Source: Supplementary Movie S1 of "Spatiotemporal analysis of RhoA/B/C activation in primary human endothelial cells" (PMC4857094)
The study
The authors build FRET sensors for the closely related GTPases RhoB and RhoC, based on an existing RhoA sensor, and use them in living primary human umbilical vein endothelial cells (HUVEC) to follow when and where each GTPase is active.

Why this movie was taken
It compares the three wild-type sensors in cells given thrombin (1 U/ml), an agonist that disrupts the endothelial barrier. Three panels each centre on a cell expressing one sensor; they carry no names, but are presumably RhoA, RhoB and RhoC from left to right, as in the matching figure. Colour is the YFP/CFP emission ratio from widefield imaging: warm colours mean a high ratio (more active GTPase), blue to purple a low one. Each panel has its own colour scale, so colours cannot be compared directly between panels. The clock runs from 0 to 890 s over 90 frames, about 10 s apart. In the matching figure thrombin is added at 110 s. Scale bar probably 10 µm, as in that figure.

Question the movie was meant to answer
Does the ratio of each sensor change after thrombin, when, for how long and where in the cell, and do the three sensors differ?

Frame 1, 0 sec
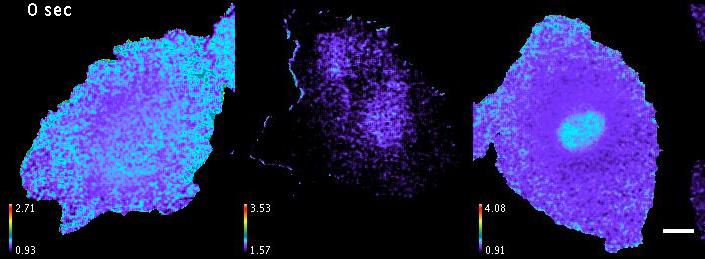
These are primary human endothelial cells, which line vessels and form a barrier whose tightness depends on the balance between cell-cell adhesion and actomyosin tension. Rho GTPases set much of that tension: GEFs load them with GTP, GAPs switch them off, and RhoGDI holds RhoA and RhoC inactive in the cytosol, whereas RhoB sits largely on endosomes and plasma membrane. In each sensor, active Rho binds a linked effector domain and raises FRET, so the ratio reports the balance of GEF and GAP activity. From other work, thrombin cleaves PAR1, which signals through G12/13 and RhoGEFs to Rho and ROCK, driving contraction. The experiment asks whether all three isoforms respond alike.

The cells are now at rest, before the expected thrombin addition, and each is well spread. The presumed RhoA cell has a low, patchy ratio, slightly higher toward parts of its periphery. The presumed RhoB cell is mostly at or below its scale's floor, with modestly higher interior patches, possibly endomembrane; its blank areas do not mean absent sensor. The presumed RhoC cell is low throughout its cytoplasm but higher over the nucleus, which may reflect sensor processing or background rather than nuclear RhoC activity. Thin bright rims are unreliable, because dim edges distort ratios.

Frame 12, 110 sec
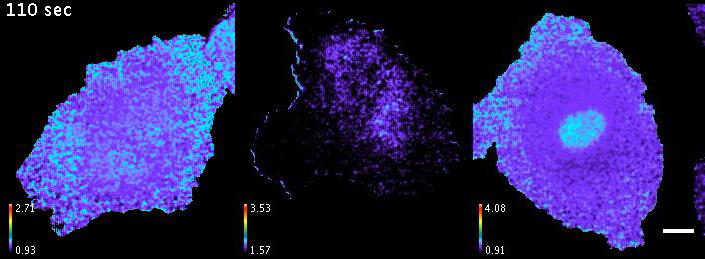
All three cells stay at rest through this baseline, with no sustained rise in any sensor, so GEF loading and GAP-driven hydrolysis are probably close to balance. The presumed RhoB cell's two interior patches fade slightly beneath their flicker. The presumed RhoA cell may drift down a little as well, without favouring its interior, and stays highest on the side facing its neighbour. In the presumed RhoC cell, the nuclear ratio fluctuates but ends about where it began. A faint downward drift that is not tied to one isoform or place fits mild bleaching better than a regulated fall in activity.

The cells also show no contraction: the RhoC cell's free side and one tip of the RhoA cell creep slightly outward, probably through ordinary lamellipodial protrusion. Thrombin is expected at about this moment, so the absence of a response is no evidence against PAR1 signalling. It sets the reference against which each isoform should be judged.

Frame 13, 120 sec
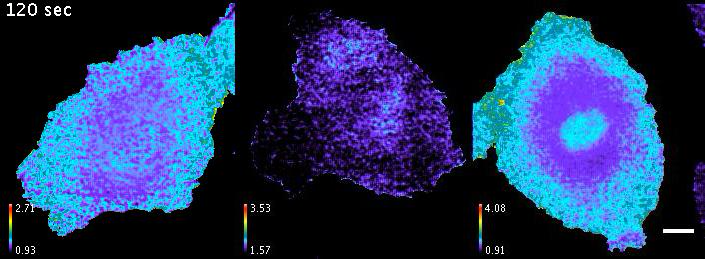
All three Rho sensors begin to respond within this single 10 s interval, as expected if thrombin has cleaved PAR1 and G12/13-coupled RhoGEFs now load Rho faster than GAPs can switch it off. The presumed RhoC cell changes most clearly: its ratio jumps around the periphery and in the adjoining cell, while the perinuclear cytoplasm stays low. The presumed RhoA cell also rises mainly toward its margins and ends. The presumed RhoB cell rises more broadly but only slightly, strengthening its interior patches and lifting much of its periphery above the scale's floor, so its newly visible outline is not spreading.

The peripheral bias probably reflects activation at the plasma membrane, since thick central regions add more inactive cytosolic sensor to the widefield signal. The RhoC cell's nuclear ratio barely changes, but neither does the cytoplasm around it, so this frame cannot say whether the nuclear signal follows the receptor response. Thin regions are also sensitive to background shifts during addition, so persistence matters. No cell has visibly contracted yet; ROCK-driven tension should follow Rho activation.

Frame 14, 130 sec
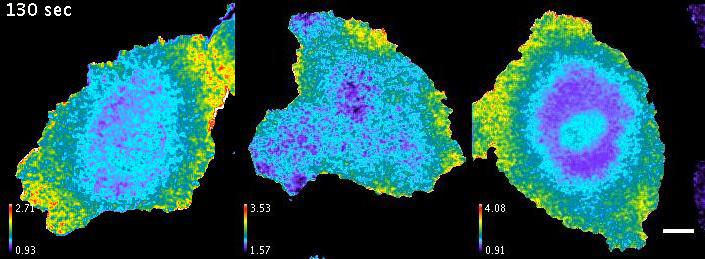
Rho activation accelerates in all three cells, so GEF loading now clearly outpaces GAP-driven hydrolysis. The persistence and growth of the rise, shared by the neighbours of the presumed RhoA and RhoC cells, makes a brief addition artefact less likely.

The presumed RhoA cell gains most at its two ends and margins, while the presumed RhoC cell's active zone extends inward, narrowing its low perinuclear ring. The ratio over its nucleus edges up by about as much as the deep perinuclear cytoplasm beside it, so the nuclear region does not stand apart from this response. The presumed RhoB cell lifts off its scale's floor almost everywhere, and its pattern reorganises: several margins are now highest, a central area lags, and the former interior patches no longer stand out. RhoB's early response is therefore peripheral too, probably reflecting its plasma-membrane pool. Two of its extensions stay low, perhaps through locally weaker GEF activity or stronger GAP activity.

No outline has retracted, so Rho activation precedes any visible contraction.

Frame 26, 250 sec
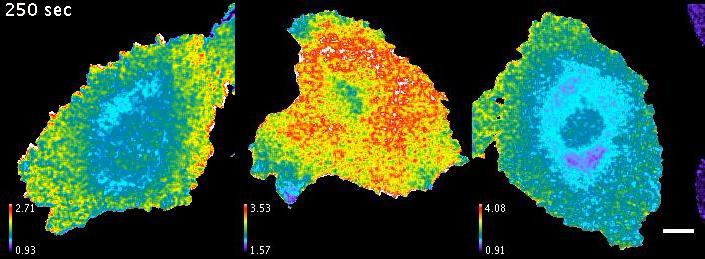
Rho activation peaks within this interval, at the margins first and then deeper inside. The presumed RhoC and RhoA cells' margins are highest at about 140 s. The RhoC periphery then falls from about 160 s, while the RhoA margin dips slightly to 200 s and climbs again, so net RhoA loading is renewed or sustained there. The presumed RhoB cell is slower: its margins surge between 130 and 150 s, saturate the scale and peak by about 170 s, then ease; its low extensions fall back strongly.

All three interiors lag. The deepest cytoplasm is highest near 240-260 s, though in RhoC it is almost level from 170 s. Active Rho or its GEFs may spread inward, or thick regions dilute an early membrane signal with inactive cytosolic sensor. Falling margins probably mean GAPs outpacing GEF loading, perhaps as PAR1 desensitises. The RhoC nuclear region rises and levels off with the cytoplasm around it, so overlying cytoplasm or membrane may supply its change.

Contraction is just beginning: small gaps appear between the RhoC cell and its neighbour, the first near 150 s, and the RhoA and RhoC footprints shrink by 2-3%.

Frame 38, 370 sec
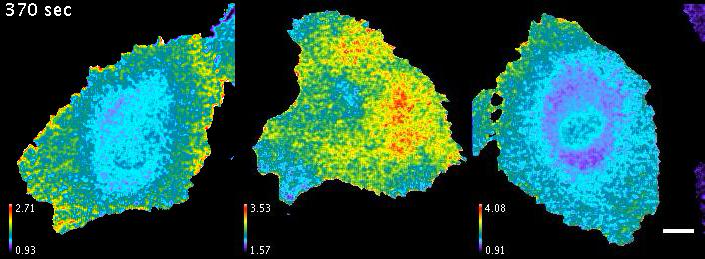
All three Rho sensors are now in net inactivation: GAP-driven hydrolysis outpaces GEF loading, probably as PAR1 signalling wanes. The presumed RhoA cell holds most of its interior activity until about 300 s, then loses it quickly by 350 s, while its ends and margins decline less. The presumed RhoB cell keeps falling, leaving two raised zones, one set well inside the margin. These could mark RhoB on endomembranes or locally sustained GEF input. One of its margins that had saturated early, beside its most pointed corner, is now low. The presumed RhoC cell continues its decay as its low perinuclear zone deepens and widens, and its nuclear region falls with it, supporting a contribution from overlying cytoplasm or membrane.

Measured against its own rise, each sensor keeps a similar share, roughly 60-70%, so the isoforms differ here more in where activity persists than in how much.

Contraction becomes visible while Rho activity falls. The gaps beside the RhoC cell's neighbour nearly triple in extent, the RhoA cell draws in at its far end and at the margin facing its neighbour, and the RhoB cell's blunt corner starts to recede. Each footprint has shrunk by another 2-3%, which fits actomyosin pulling that lags Rho activation.

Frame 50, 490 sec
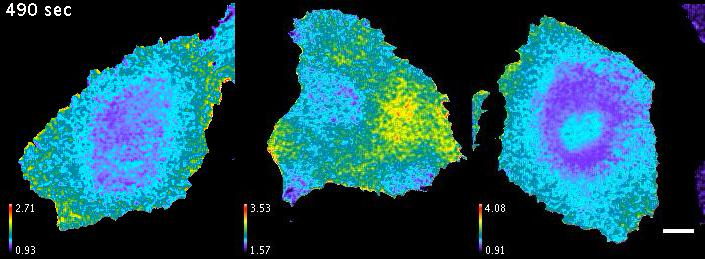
Net inactivation continues in all three cells, with GAPs still outpacing GEF loading, but Rho activity decays unevenly. The presumed RhoB cell falls fastest between 390 and 430 s: its upper active zone largely disappears and a central low area widens, while the inner zone away from that area loses proportionally less. Locally sustained GEF input or a more stable RhoB pool could explain this. The presumed RhoA cell loses activity gradually, its interior ahead of its margins. The presumed RhoC cell's low perinuclear zone spreads outward, partly restoring the resting contrast with its nucleus. Every sensor has lost about half of its rise by 420-450 s.

Retraction is now clear and outlasts the Rho peak, perhaps through persisting myosin phosphorylation. The RhoB cell's blunt corner, already receding, draws in faster, and only from about 450 s does its ratio rise there. The rise follows the start of retraction, so it may sustain the pull or reflect edge thickening, but it did not begin it. The gaps beside the RhoC cell's neighbour merge as connecting strands are lost and the neighbour withdraws, which favours real separation. The RhoA cell's far end keeps drawing in. One free corner of the RhoC cell starts to edge outward from about 450 s, so retraction and protrusion occur in the same cell.

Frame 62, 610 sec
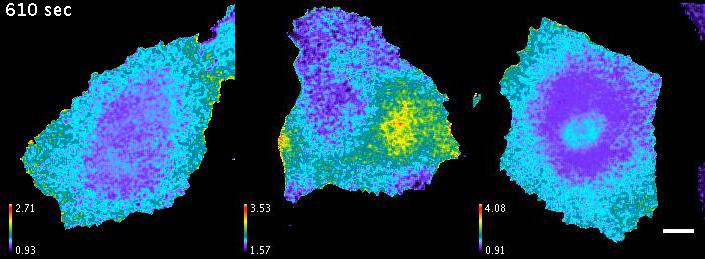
RhoB inactivation now becomes strongly regional. The upper lobe of the presumed RhoB cell declines slowly until about 550 s, then drops toward its scale's floor by 590 s and merges with the central low area. Meanwhile the inner active zone dips only modestly and is still high at 610 s. Bleaching alone would not spare one zone this way, so local GEF input, weaker GAP activity or a stable endomembrane pool probably sustains it. The retracting blunt corner keeps drawing in while its ratio stays raised, in keeping with local RhoB-linked tension, though thickening of the gathered edge could look the same.

The presumed RhoA cell loses activity gradually, now at its ends and margins too, with the side near its neighbour among the last to fall. Its far end continues to pull in although its interior is almost back to rest, so contraction clearly outlasts the RhoA signal. The presumed RhoC cell's low perinuclear zone widens slightly, and its nuclear ratio stays distinct.

The RhoC cell's free corner, where the ratio is falling, advances further, possibly local re-spreading as Rho activity falls. Its neighbour's visible sliver shrinks to a remnant, through further withdrawal or thinning below the mask threshold.

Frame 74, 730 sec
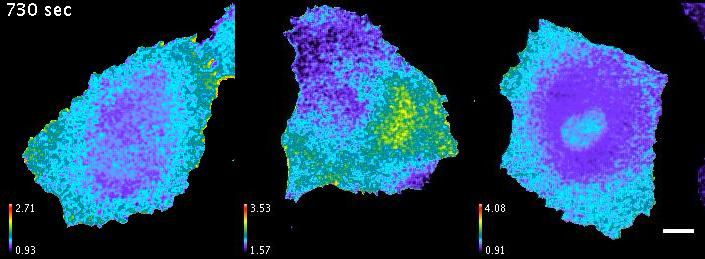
RhoB inactivation continues region by region, while RhoA approaches a steady state. The upper lobe of the presumed RhoB cell sinks further, with parts at the scale's floor from about 690 s, close to their resting level. Its inner active zone also loses intensity but stays clearly raised, so that pool is slow to inactivate rather than locked on. The blunt corner loses its high ratio by about 690 s, and its retraction slows to a creep without re-spreading. Its RhoB activity was therefore transient, and tension or lost adhesion may keep it drawn in. The hollow in the lower margin fills slightly, and the once-low corner beside it joins the raised zone, through local reactivation or edge thickening.

The presumed RhoA cell's ratio barely changes beyond flicker, suggesting that GEF and GAP activity are near balance again, although its far end still creeps inward. The presumed RhoC cell's low zone spreads toward its still-advancing corner, consistent with re-spreading where RhoC activity is low, while its narrow tip at the opposite end begins to draw in. Its neighbour's remnant has gone, again through withdrawal or thinning below the mask threshold.

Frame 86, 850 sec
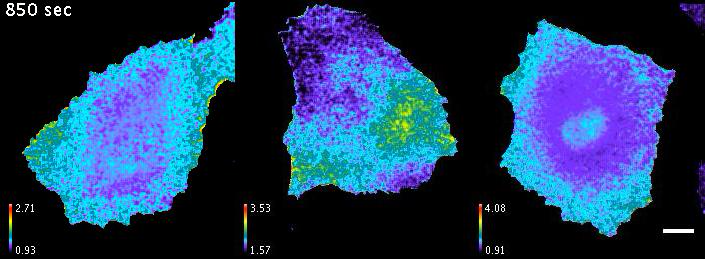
The three Rho sensors now settle toward a new steady state, with GEF loading and GAP-driven hydrolysis close to balance again about 12 min after the expected thrombin addition. The presumed RhoA cell shows no net change beyond flicker, apart from a slight further loss at its margins, and keeps its contrast of low interior and higher ends.

In the presumed RhoB cell, floor-level ratio spreads along the margin from the upper lobe, while the inner zone stays raised. That zone flares around 770-790 s but is back down by 810 s, so this is not secure evidence of reactivation. The lasting regional difference suggests that local GEF-GAP balance, or a stable endomembrane pool, outlives receptor signalling; total sensor abundance should largely cancel in a ratio.

Two cells now re-spread locally where Rho activity is lowest. The RhoB cell's upper lobe pushes one side outward, mostly after 790 s, and the presumed RhoC cell's low-ratio corner advances further while its opposite tip retracts. Local Rac-driven actin assembly could power both, although in pooled HUVEC thrombin suppresses Rac1 during the first 10 min and it recovers only by 30-60 min [PMC4254100]. The RhoA cell's far end stays drawn in, so recovery of shape is patchy.

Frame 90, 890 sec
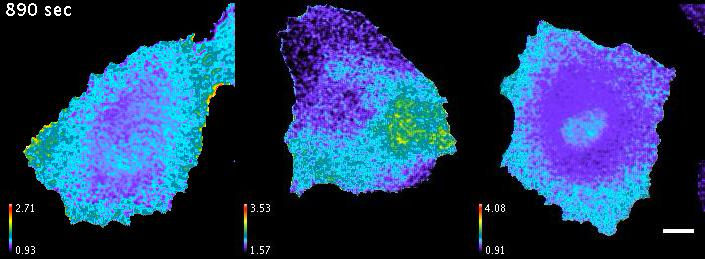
The three Rho sensors remain close to steady state as the recording ends, so GEF loading and GAP-driven hydrolysis stay nearly matched. The presumed RhoA cell keeps its low interior and higher ends. In the presumed RhoB cell, the inner zone and lower corner brighten around 870-880 s and drop back by 890 s, which is flicker rather than renewed activation. The upper lobe, still near its scale's floor, continues to push outward. The presumed RhoC cell loses a little more peripheral activity from about 870 s, its nuclear ratio remains distinct, and its free corner still creeps forward as the opposite tip draws in.

Across the movie, all three isoforms respond within about 20 s of the expected thrombin addition, at the margins first and with RhoB slowest to peak. RhoC's margin starts to decay earliest and RhoA holds a plateau, yet all three lose half of their rise by about 420-450 s. RhoB is set apart mainly by region: its inner zone keeps about half of its rise while its upper lobe returns nearly to rest. The cell footprints end roughly a tenth smaller than at the Rho peak. With one main cell per sensor and separate scales, these differences are suggestive, and amplitudes cannot be ranked by colour.

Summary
Thrombin cleaves PAR1, which from other work signals through G12/13 to RhoGEFs; GAPs oppose them, and active Rho raises actomyosin tension through ROCK. In these HUVEC, all three sensors stay quiet until 110 s, begin rising by 120 s and are clearly raised by 130 s, most strongly toward the margins. The margins peak near 140 s for RhoC and RhoA and by about 170 s for RhoB, while all three interiors are highest later, near 240-260 s. RhoC's margin decays from about 160 s, RhoA holds a plateau until about 300 s, and RhoB falls region by region; each has lost half of its rise by about 420-450 s. Shape change lags activation. Gaps open beside the RhoC cell from about 150-250 s and its neighbour withdraws by 490 s, the RhoA cell's far end and a blunt RhoB corner draw in, and the footprints shrink by roughly 8-13%, unevenly. Local re-spreading appears at low-ratio edges: one RhoC corner from about 450 s, and RhoB's upper lobe mostly after 790 s. Contraction therefore outlasts peak Rho activity.

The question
The movie answers this partly. Every sensor's ratio rises within about 20 s of the expected thrombin addition (0 versus 130 s). The rise is margin-first in all three, slowest to peak in RhoB, and declines over minutes. At 370 s each keeps a similar share of its own rise, roughly 60-70%, so the clearest difference is in place: RhoA and RhoC are lowest inside, whereas RhoB keeps raised zones well inside its margin. By 730-890 s RhoA and RhoC are near rest in their interiors with modestly raised margins, and RhoB keeps a raised inner zone while its upper lobe nears the floor. One main cell per sensor, unnamed panels, separate scales, RhoB values clipped at both ends of its scale, and no vehicle or inactive-sensor control mean that isoform differences are suggestive, and amplitudes cannot be ranked.

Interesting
1. RhoB stays active in one inner zone (370-890 s), which keeps about half of its rise while the upper lobe returns nearly to rest. A stable endomembrane pool or locally sustained GEF input could explain this. I am fairly sure of the pattern, unsure of the cause. Confocal imaging with endosome markers, plus an effector-binding-dead sensor, would test it.

2. A blunt corner of the RhoB cell retracts by about one scale-bar length, starting at about 310-370 s while its ratio is still falling; the ratio rises there only from about 450 s and fades by 690 s. Local RhoB could sustain this pulling but did not start it, or the gathering edge could distort the ratio. I am confident of the order, but my confidence in a RhoB role is low. ROCK inhibition, RhoB knockdown and simultaneous myosin imaging would separate these.

3. The RhoC cell's nuclear region has a higher ratio than its surroundings at rest, and rises and falls with the cytoplasm around it. Similar nuclear contrast appears in two of the three panels of the paper's other movie, so it may not be special to this sensor. A fixed offset plus signal from overlying cytoplasm or membrane could explain it; nuclear RhoC activity is doubtful. Optical sectioning, a dead sensor and a nucleus-excluded sensor would test this.

